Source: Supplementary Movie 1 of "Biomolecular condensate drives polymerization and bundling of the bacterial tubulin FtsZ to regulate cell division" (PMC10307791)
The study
The authors work on the PomX/PomY/PomZ proteins, which position the division site in the rod-shaped bacterium Myxococcus xanthus. They combine imaging of living cells with experiments on purified proteins to ask how these proteins assemble and how they act on the tubulin homologue FtsZ.

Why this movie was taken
It is part of the basic description of PomY on its own. There are no cells. Purified PomY fused to mCherry (magenta, 4 µM) is in buffer with 4% (w/v) PEG8000, a crowding agent that mimics the crowded cell interior. Brighter magenta means more PomY-mCherry. No PomX or FtsZ is added. Imaging is by fluorescence microscopy in a coated glass-bottomed chamber. The two panels are two separate time series of the same condition, each with its own clock: left 0 to 768 s, right 0 to 777 s. White boxes mark the regions used for stills in the paper's figure. Scale bars 5 µm.

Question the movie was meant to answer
What form does PomY-mCherry take under these conditions, and how, if at all, do its shape, size, number and position change with time?

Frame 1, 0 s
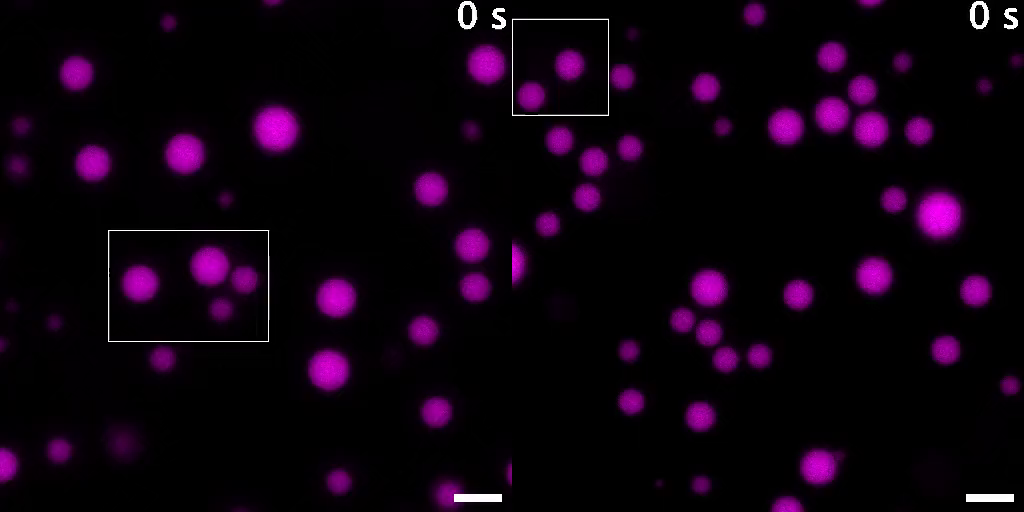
PomY-mCherry has already separated from solution into dense, round bodies, each rich in protein and surrounded by buffer that looks nearly empty by comparison. In *M. xanthus*, PomY works in a cluster with PomX and the ATPase PomZ; this cluster sits on the nucleoid, moves to midcell and promotes assembly of the FtsZ ring there. Here PomY is alone, so whatever forms must come from PomY molecules binding one another, helped by PEG, which crowds the protein and favours self-association. The fusion's mCherry reports where PomY is concentrated.

In both series the bodies are smooth, circular and roughly 1 to 5 µm across, with no filaments or branched clumps. A round outline is what surface tension gives a liquid droplet, whereas solid aggregates are usually irregular, but shape alone cannot prove fluidity. Signal fills each body throughout rather than forming a shell. Smaller ones look dimmer, probably because they are thinner or out of focus rather than poorer in PomY. Assembly evidently began before the clock started.

Several bodies lie close together, including those in the boxes. If they are liquid, touching neighbours should fuse and relax into one larger sphere; if gel-like or solid, they should stick and keep their outlines.

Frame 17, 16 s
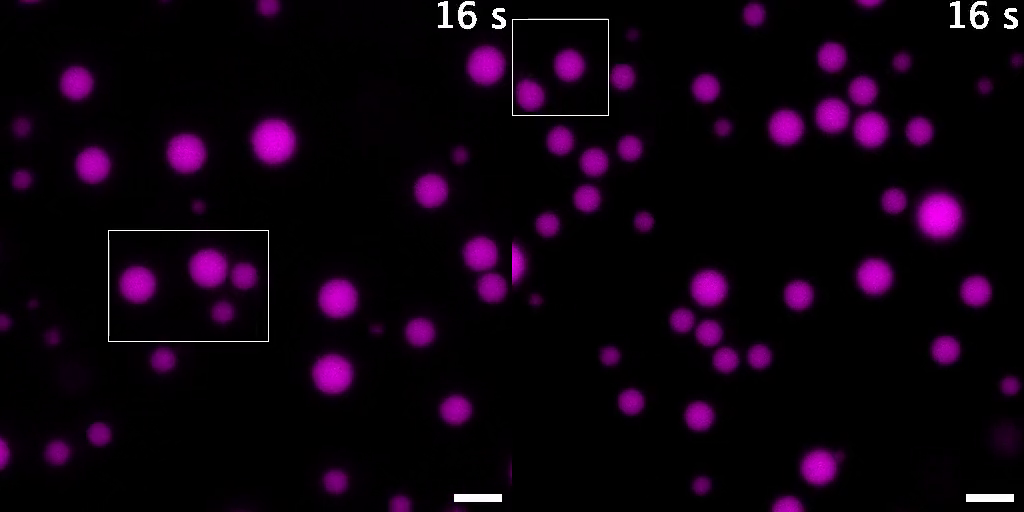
Some PomY bodies in the left series are moving independently through the buffer by thermal motion, while others are already held nearly still. Over 16 s about a fifth of them shift 2–3 µm, in different directions, which is reasonable for free Brownian motion at this size and argues against bulk flow or a connecting network. About half, including most of the larger ones, move less than 0.4 µm, too little for free diffusion, so they are probably settled close to the glass or stuck weakly to it. In the right series almost all bodies stay within 0.1 µm and only a few small ones wander, so adhesion to the coated glass is probably more complete there. Faint small bodies sharpening into view are most likely drifting into focus rather than newly formed.

Most bodies keep their size, so growth from dissolved PomY is not detectable on this timescale. Two bodies near the right edge of the left series come almost into contact but remain separate. The lower boxed body in the right series changes from round to slightly elongated by 16 s, perhaps because it has just merged with a small neighbour. If it is liquid, it should round up again within seconds.

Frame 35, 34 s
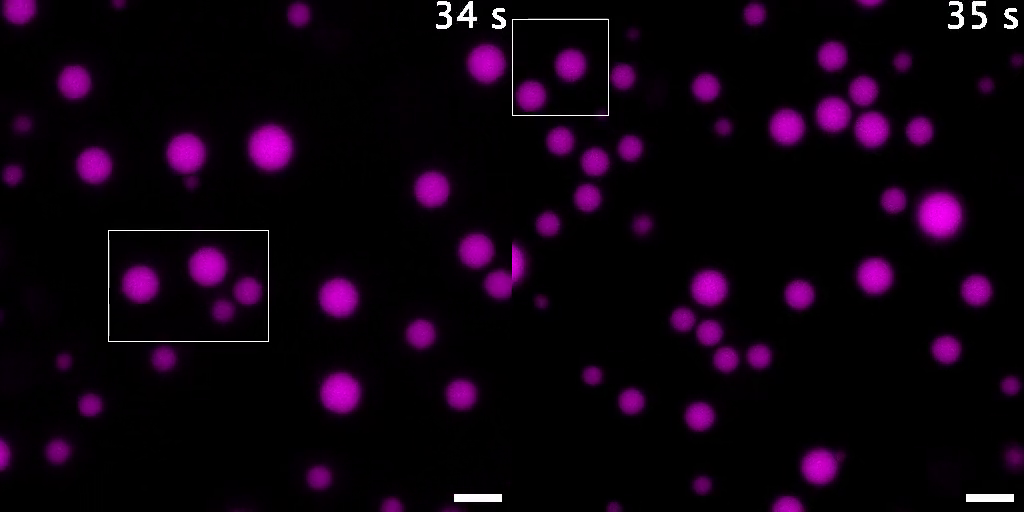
PomY-mCherry bodies can fuse like liquid droplets. In the left series, a small body drifts up to a larger one near the right side and touches it at about 20 s. It is a bulge on its neighbour by 22 s, the joint body is slightly oval at 24 s, and it is round again by 28 s. PomY molecules inside must therefore be able to break and remake contacts within seconds, letting surface tension pull the merged material into a sphere. The small partner adds only about a tenth of the volume, so the diameter hardly changes. Overlap at different depths is less likely, because the small body does not reappear.

The elongated boxed body in the right series has also rounded up, consistent with a recent merger. Contact does not guarantee fusion, though: the close pair at the left series' right edge stays separate, and a tiny body beside a large one low in the right series remains distinct. Such pairs may be at different heights or still separated by a thin film of buffer.

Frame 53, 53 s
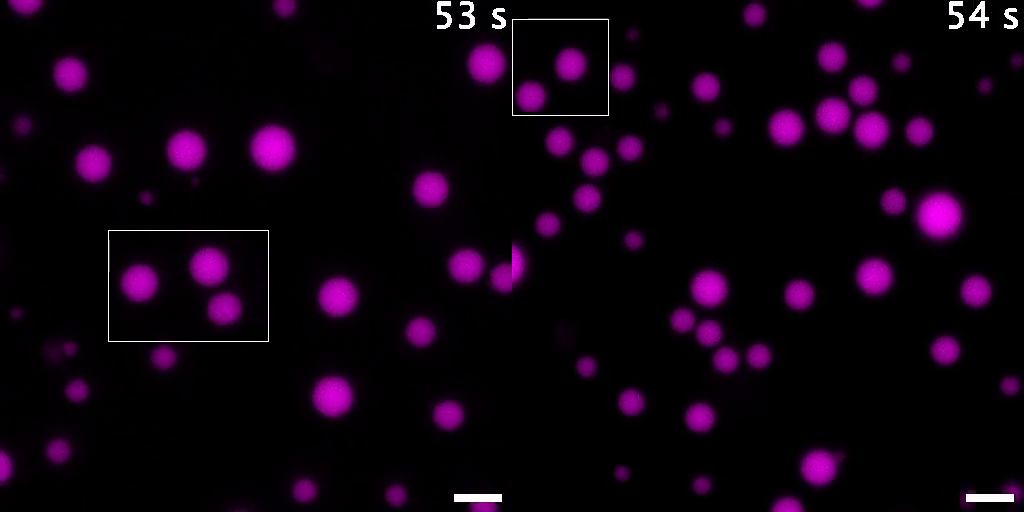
Two PomY-mCherry bodies in the left series' box fuse, giving clearer evidence of liquid behaviour because the partners are of similar size. They come close at about 36 s, drift apart again, and meet once more at 47 s. By 49 s they are a single elongated body, and by 53 s it is round. Surface tension thus reshapes the whole body within about 4 s, so PomY's contacts with its neighbours must be weak enough to rearrange that fast.

The product is roughly 3.4 µm across, close to what pooling the volumes of the two partners (about 2.9 and 2.3 µm) predicts. It therefore grew by merging, with no need for extra PomY from solution. It is also brighter than either partner, which fits the idea that small bodies look dim because they are thin or out of focus.

The failed first approach suggests a height difference or a buffer film delayed contact. The close pair at the left series' right edge stays separate, and the larger right-series bodies barely move.

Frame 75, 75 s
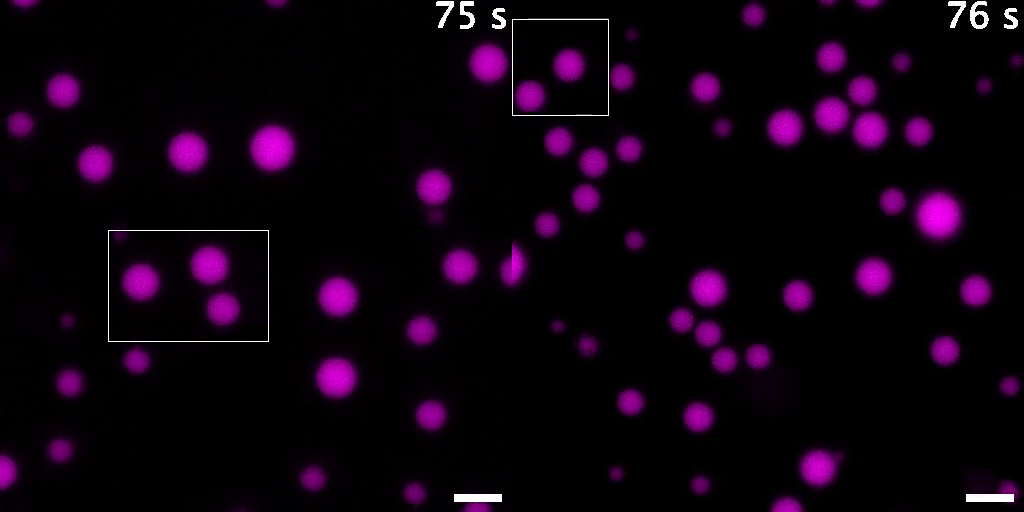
PomY-mCherry bodies keep growing by chance encounters. At the far left of the left series, a body drifts in beside a smaller, dimmer one; they touch at about 69 s, form an elongated body at 71 s, and have become a single round one by 75 s. Rounding within about 4 s again points to liquid contents. A second merger takes place below and left of the left-hand box: a dim, blurred body sharpens as it comes into focus, touches a brighter neighbour at 59 s, and by 61 s the two are one slightly oval body that soon rounds up.

Collision limits the pace. The close pair at the right edge of the left series nears contact at 57 s, then separates without fusing, so proximity alone neither fuses nor binds bodies. A body about 4 µm wide shifts nearly 2 µm, so it is still free.

In the right series the large bodies hold position, and the tiny body beside one still has not merged, perhaps because settling and weak adhesion prevent real contact. Unmerged bodies show no clear size change, so exchange through the buffer remains undetectable.

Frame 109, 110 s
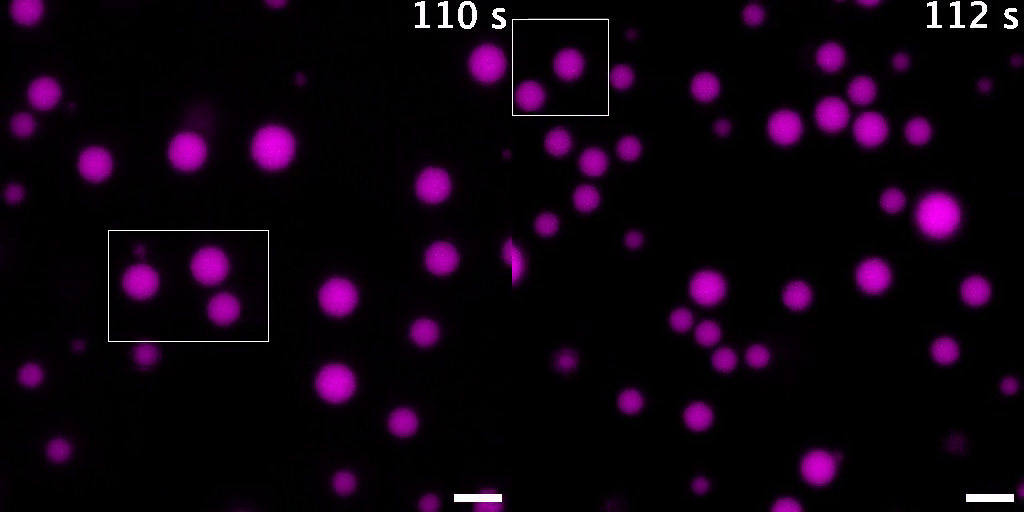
PomY-mCherry coarsening continues at a low rate, with one small merger resolved in each series over these 35 s. In the left series, the body near the right side that took up a small partner at 20 s takes up another: a blurred droplet hovering beside it touches it at about 80 s, is a bulge at 82 s, and is gone by 86 s, leaving a round body barely wider than before. In the right series, two small neighbours meet at about 93 s, form one oval body by 95 s and are nearly round by 101 s. Rounding within a few seconds again fits liquid contents.

Most encounters still fail. In the left series, smaller bodies wander 3–4 µm without obvious change in size, and the pair at its right edge moves farther apart as one partner leaves the field, so it never adhered. The three boxed bodies stay separate, even though the two on the right are less than a micrometre apart and a tiny one drifts up beside the third.

Blurred bodies elsewhere appear and fade as they cross the focal plane, so some PomY droplets still float above the settled layer. The large right-series droplets stay fixed, consistent with weak adhesion that keeps close neighbours from fusing.

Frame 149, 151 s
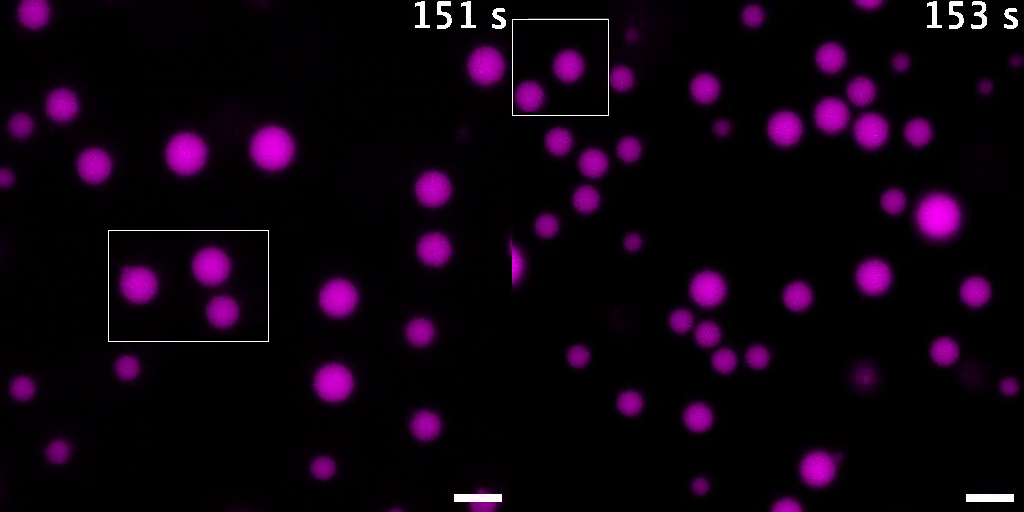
A floating PomY-mCherry droplet has come down and fused with a droplet in the imaged layer. In the left series, a blurred droplet hovers from about 108 s above the left of the two large bodies over the box; by 135 s it has joined that body, which is briefly slightly oval and then round by about 141 s, grown by about 0.2 µm in width. Sedimentation can therefore supply fusion partners from above, while isolated droplets keep their size, with no measurable exchange of PomY through the buffer.

In the left series' box, a tiny droplet beside the leftmost body disappears by 119 s as that body bulges briefly toward it and widens slightly, so it was probably absorbed. A similar one approaches its upper left side from about 139 s, leaving a small bulge there at 151 s. This could be the start of coalescence or just overlap at different heights; prompt rounding would support fusion.

In the right series, a blurred droplet left of centre sharpens by 120 s and then stays in focus while moving only about 1 µm, so it has probably sunk to the settled layer. Sedimentation can thus also add visible droplets without new condensation. The tiny body beside the large lower droplet still has not fused. Smaller left-series droplets still wander about 2 µm, whereas most right-series droplets hold position.

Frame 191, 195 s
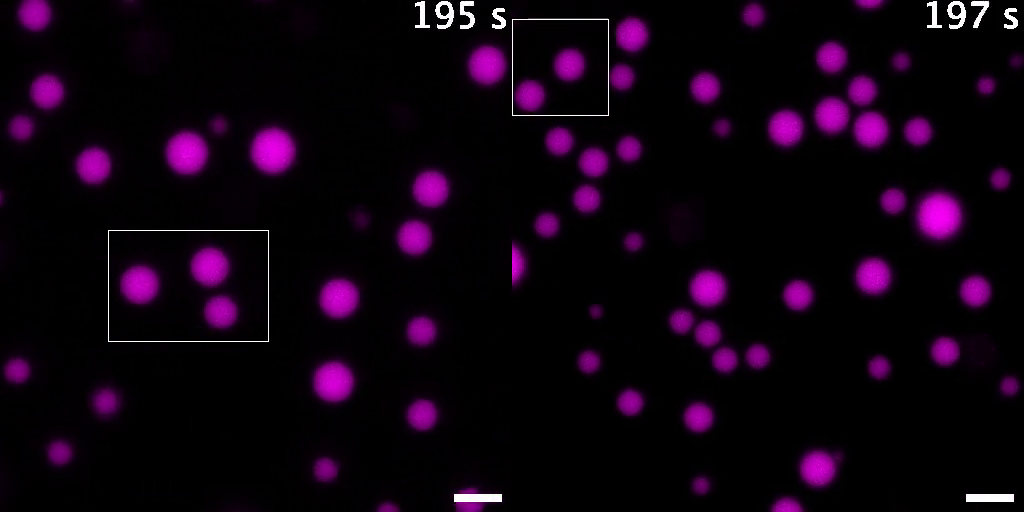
The leftmost PomY-mCherry droplet in the left series' box has probably absorbed its tiny partner: the bulge seen at 151 s is gone by 160 s, leaving a smooth, round body. Prompt rounding was the expected sign of fusion, although the partner could still have slipped out of focus.

The clearest change is sedimentation in the right series. A blurred droplet beside the box at about 160 s sharpens by 174 s and stays in focus, already about 3 µm wide, so it formed and grew above the imaged layer. Another, lower right, fades in and out before sharpening by 197 s, suggesting that thermal motion competes with settling. A small droplet visible from 162 to 191 s is gone by 197 s, more likely out of focus than dissolved.

Near the upper right edge, a tiny droplet appears double at 191 s and single, slightly brighter, at 197 s, perhaps another merger. Two left-series droplets come within about 1 µm by 166 s, then separate again without fusing. Isolated droplets keep their size.

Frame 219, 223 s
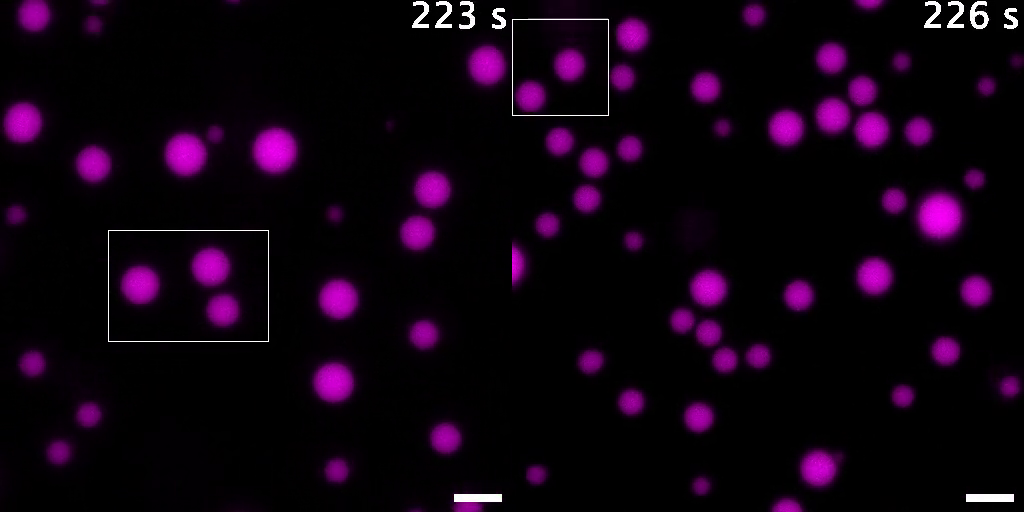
Another fusion confirms that the PomY-mCherry droplets are still liquid more than three minutes into the series. Near the left edge of the left series, two neighbours about 3.6 and 2.7 µm wide hover close together until 213 s, are joined as a lopsided body at 217 s, and form one round droplet by 223 s. The product, roughly 4 µm across, is what their pooled volumes predict. Rounding within 6 s shows no obvious hardening since the early fusions, though these time steps are too coarse to exclude a modest slowdown.

In the right series, a wandering tiny droplet lies against a small neighbour at 220 s and is gone by 226 s. It was probably absorbed, but loss from focus is possible. A blurred droplet low in that field sharpens from about 208 s, as if settling, while another sharpens near 208 s and fades again, so some material still floats. The boxed droplets remain separate, and unmerged ones keep their size, so coarsening still proceeds by rare collisions.

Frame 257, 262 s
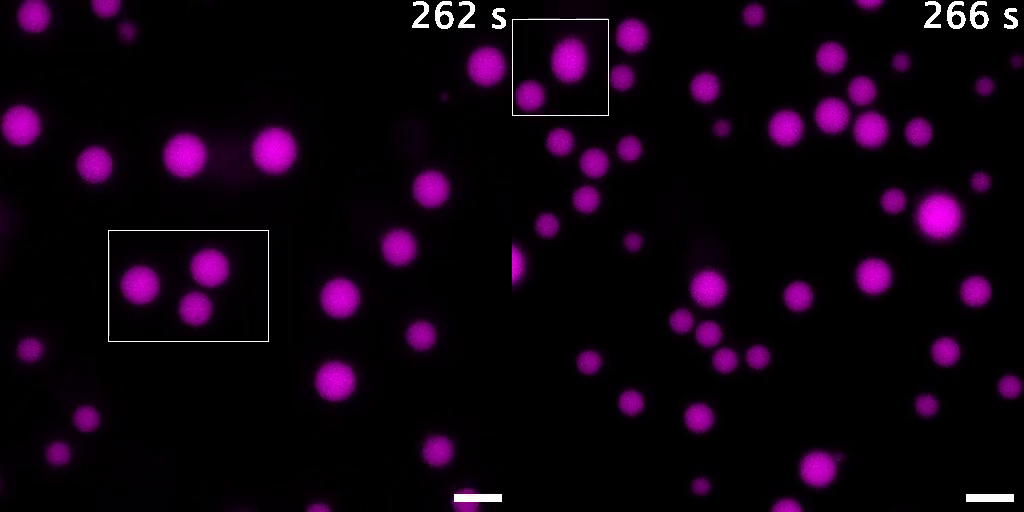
The settled PomY-mCherry droplets can still fuse when a floating one comes down on them. In the right series' box, a blurred droplet appears beside the upper body from about 241 s, sharpens as it sinks, and lies against it by 260 s. At 266 s the two are one smooth oval, about 3.7 by 4.7 µm, caught while surface tension is still rounding it. Its size roughly matches the pooled volume of the partners. So adhesion to the glass does not stop fusion; it probably just keeps settled neighbours from reaching each other, leaving sedimentation to supply new partners.

In the left series' box, the smallest droplet slides about 3 µm past its upper neighbour, nearly touching it at 256 s, yet they stay separate. The close pair to its right also drifts apart. Above that box, a tiny droplet that has hovered at the surface of a large one for more than 20 s finally joins it: they touch at about 246 s and only a bulge remains at 250 s. The long wait suggests that draining the buffer film, not PomY rearrangement, sets the delay. Isolated droplets keep their size.

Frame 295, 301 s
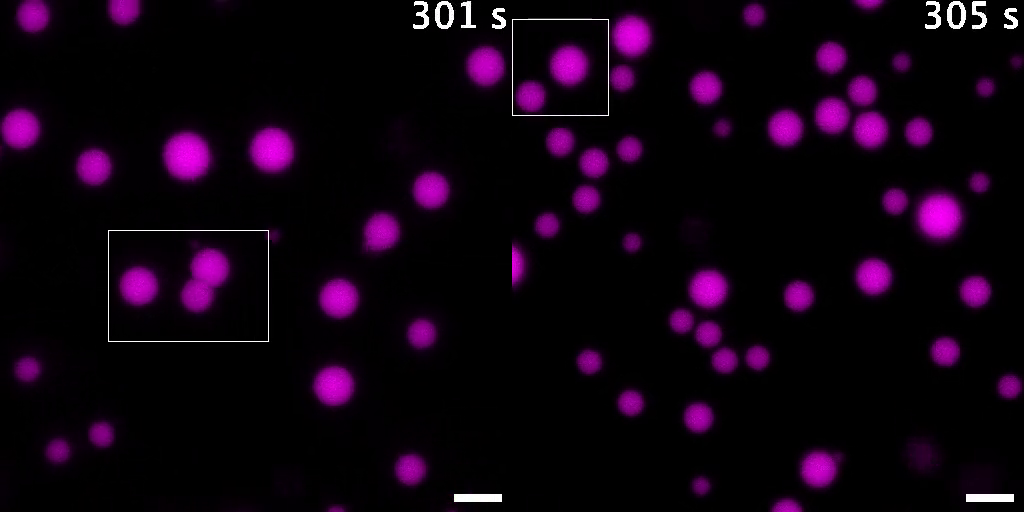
Descending PomY-mCherry droplets keep feeding those in the imaged layer, and merging remains fast at five minutes. In the left series, a blurred droplet between the two large ones above the box sharpens as it sinks and lies against the left one by 287 s. The joint body is slightly oval at 295 s and round by 301 s, grown from about 4.4 to 4.9 µm. In the right series, the boxed oval finishes rounding within about 8 s of joining, as surface tension predicts. The large central body takes up a faint droplet that lands on its upper side at about 284 s; it is slightly oval at 287–289 s and then round, a little wider than before. The boxed body's neighbour just outside the box grows and brightens by about 293 s, probably by absorbing a droplet from above, although contact is unresolved.

Settling is not one-way: a small droplet low in the right series drifts and blurs by 305 s, so it has probably lifted out of focus rather than dissolved.

In the left box, the two right-hand droplets separate and then meet at 301 s, with a boundary still visible. Prompt rounding would show fusion; a persistent boundary would suggest overlap at different heights.

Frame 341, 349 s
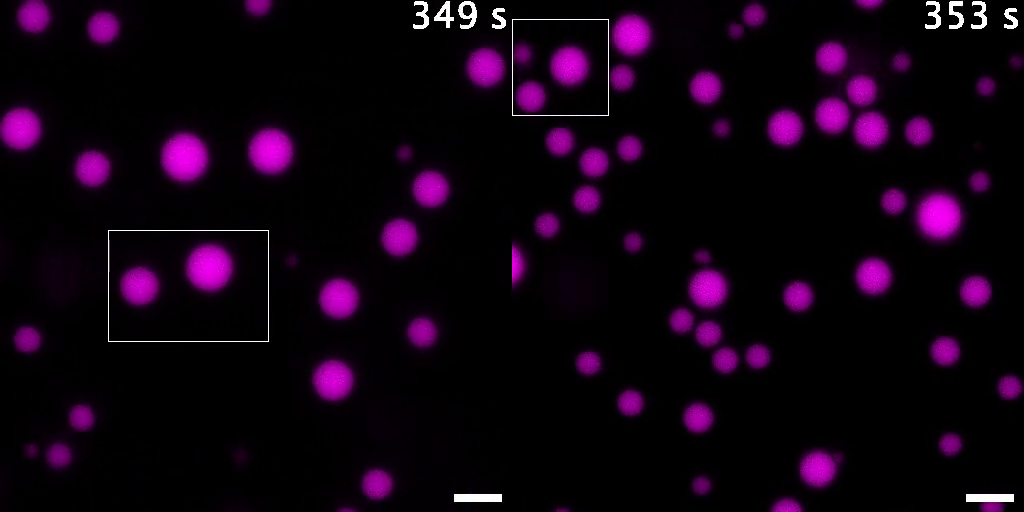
The contact in the left series' box was real: the two right-hand PomY-mCherry droplets have fused, which rules out simple overlap at different heights. Still separated by a boundary at 301 s, they form one slightly oval body at 310 s and a round one by 316 s. From partners of about 3.9 and 3.4 µm comes a product nearly 4.8 µm wide, close to their pooled volume, so PomY contacts still rearrange within seconds after five minutes.

A bulge on a droplet to the right of this box also vanishes by 310 s, probably absorbed. Collision remains the bottleneck: two small droplets at lower left close to under 1 µm at about 332 s, then separate.

In the right series, a blurred droplet at lower right sharpens from 314 s and stays in focus, perhaps the one that had lifted away, returning. A tiny droplet drifts to the large central one by 345 s but remains distinct. Settled, isolated droplets keep their size, so transfer through the buffer is still undetectable.

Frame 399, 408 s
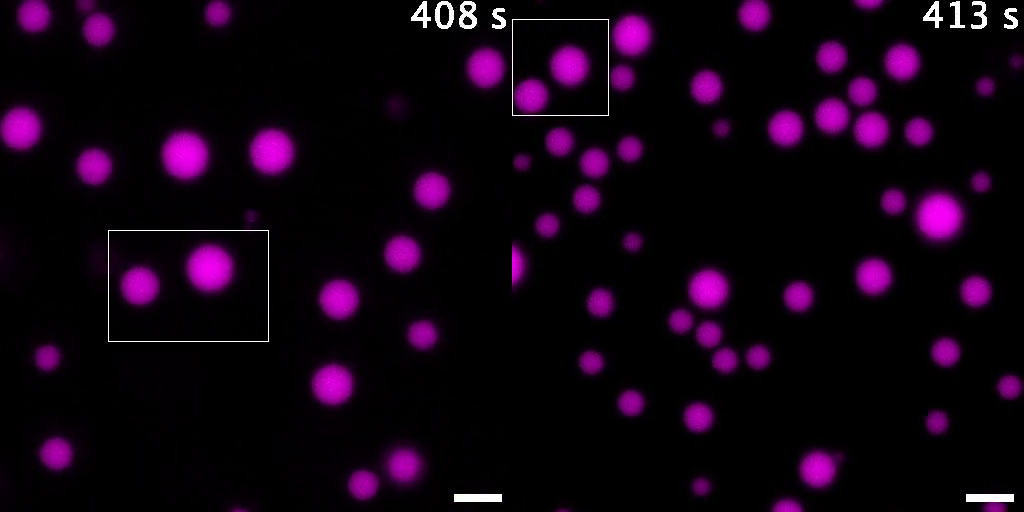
The PomY-mCherry droplets keep coarsening by collision, with floating ones still joining the imaged layer. At the lower left of the left series, probably the pair that earlier parted without fusing now merges: two droplets about 2.6 µm wide are joined at 359 s and form one round droplet by 369 s. It is about 3.4 µm across, close to their pooled volume. A failed approach therefore reflects incomplete contact, not an inability to fuse.

The right series is unusually active. Near the top, two tiny droplets merge at about 370 s; their product touches a small neighbour at 382 s, and by 395 s the two are one larger droplet. Nearby, a blurred droplet reaches a tiny one at 364 s and by 374 s there is a single sharp droplet, so it absorbed the tiny one as it settled. The droplet hovering above the large central body blurs, then joins it: it is a bulge at about 393 s and gone by 399 s, leaving that body slightly wider. The lower boxed body also widens from about 2.9 to 3.4 µm between 389 and 399 s with no partner clearly in focus, perhaps by absorbing one from above. Another droplet sinks into focus left of centre by 395 s and stays separate, while a large one is still settling at the left series' lower right.

Droplets without a partner keep their size, so growth still needs no detectable transfer through the buffer.

